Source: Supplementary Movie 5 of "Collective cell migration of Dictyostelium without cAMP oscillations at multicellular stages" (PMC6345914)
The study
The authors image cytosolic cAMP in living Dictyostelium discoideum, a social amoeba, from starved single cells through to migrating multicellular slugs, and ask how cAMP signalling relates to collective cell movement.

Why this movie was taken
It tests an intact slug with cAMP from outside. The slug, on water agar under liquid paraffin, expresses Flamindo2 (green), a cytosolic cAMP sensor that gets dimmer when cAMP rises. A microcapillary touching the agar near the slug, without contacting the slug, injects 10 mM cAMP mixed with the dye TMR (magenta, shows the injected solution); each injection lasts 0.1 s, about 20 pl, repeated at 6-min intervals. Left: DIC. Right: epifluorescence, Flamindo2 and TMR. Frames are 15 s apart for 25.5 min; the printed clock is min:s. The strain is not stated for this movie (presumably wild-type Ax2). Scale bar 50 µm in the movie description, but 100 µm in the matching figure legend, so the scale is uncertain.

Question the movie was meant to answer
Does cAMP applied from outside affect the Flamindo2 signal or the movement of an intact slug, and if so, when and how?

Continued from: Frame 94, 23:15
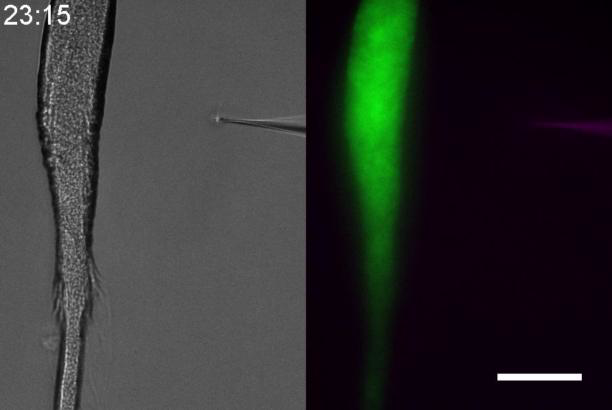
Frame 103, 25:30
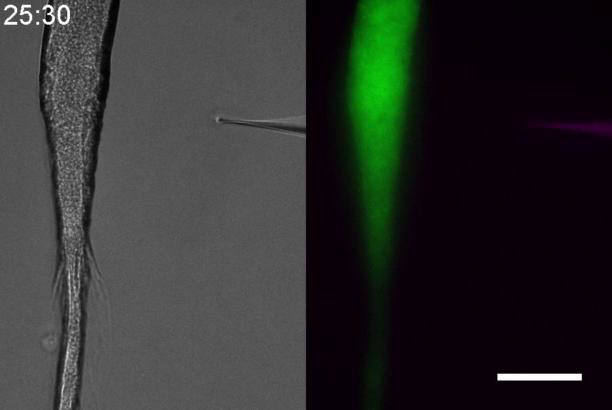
The slug's cells regain full speed and keep moving forward through the sheath. Cells in the broad part stream at about 6 or 12 µm/min from 24:00, the rate they had before the fourth pulse, and the shoulder and the sheath folds behind it shift forward. Flamindo2 almost vanishes from the narrow strand behind the folds while lengthwise pleats appear there. I called this strand a thinning taper, but it now looks more like collapsing sheath with a few cells left inside, since a faint signal persists at its far end.

Flamindo2 also dims in the broad part, but gradually and without recovery, unlike the dips after the pulses, and no dark band travels. Redistribution of tissue probably explains much of it.

TMR stays in the capillary, so no fifth pulse is visible. Across four pulses, the movie shows a repeated transient dip in Flamindo2 and a repeated stall or slowing of cell movement, without chemotactic turning or a visible relay wave. The dips support a rise in cytosolic cAMP. Without an injection lacking cAMP, effects of the injection itself cannot be excluded.

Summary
The slug is a collective of Dictyostelium cells crawling tip-first inside a slime sheath that stays largely on the agar. Waists, folds and the trailing strand therefore lag while cells stream forward. Four cAMP pulses arrive, at 01:30, 07:30, 13:30 and 19:30. The accompanying TMR reaches the flank, then fades over a few minutes.

After every pulse Flamindo2 dims within 15–30 s, is lowest at about 30–60 s and largely recovers by about 2 min. The dip is about 6–11% over the body after the first pulse, 10–15% behind the tip but only 2–4% further back after the second, 7–12% after the third and about 4–8% in the broad part after the fourth. It appears on both flanks together, with no travelling dark band.

Cell streaming falls on the same schedule. It stops and slips slightly backward after the first pulse, nearly stops after the second and fourth, and loses about two thirds of its speed after the third. It then recovers over about 2–4 min. The tip stops only after the first pulse and slows after the next two; it leaves the field after 17:00.

Slower Flamindo2 drift between pulses largely follows tissue thickness as the rear empties.

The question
The movie answers yes for both. Outside cAMP is followed by a small, reversible, body-wide dimming of Flamindo2, best explained by a transient rise in cytosolic cAMP: it repeats four times and follows the dye with a delay. The 01:30–03:45, 07:30–09:15, 13:30–15:15 and 19:30–21:15 frames show it. It is nearly simultaneous along the body, so a direct response to diffusing cAMP suffices. Relay over short distances is not excluded, but no wave is seen.

For movement, each pulse is followed by a temporary stall or slowing of the cells, then full recovery, without turning toward the source. Four matched responses make spontaneous pausing unlikely, but no cAMP-free injection is shown, so an effect of the injection itself remains possible. The movie does not show whether the cAMP rise causes the stall.

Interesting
1. The cAMP rise and the stall begin within the same 15 s, and movement recovers with or slightly after Flamindo2. Internal cAMP might halt the cells, or receptors might do both separately. In natural waves during early aggregation, cells round up and stop at the top of the wave (PMC6478855). I am confident of the timing, not of the mechanism. Pulses of buffer, cAMP and a receptor agonist that does not rise inside cells, with adenylyl cyclase blocked, would separate them.

2. The third pulse carried the least dye and caused the mildest stall, while the fourth stalled the cells deeply again. Response depth may follow dose and not fade with repetition. Confidence is low to moderate, because starting speed and tip position also changed. Graded doses in random order would test it.

3. After the second pulse the front part dims much more than the waist and rear, although other pulses dim the body more evenly. Cells might differ in readiness to respond, or cAMP might have reached them unequally. Confidence is high for the pattern and low for the cause. A ratiometric sensor with cell-type markers would test it.

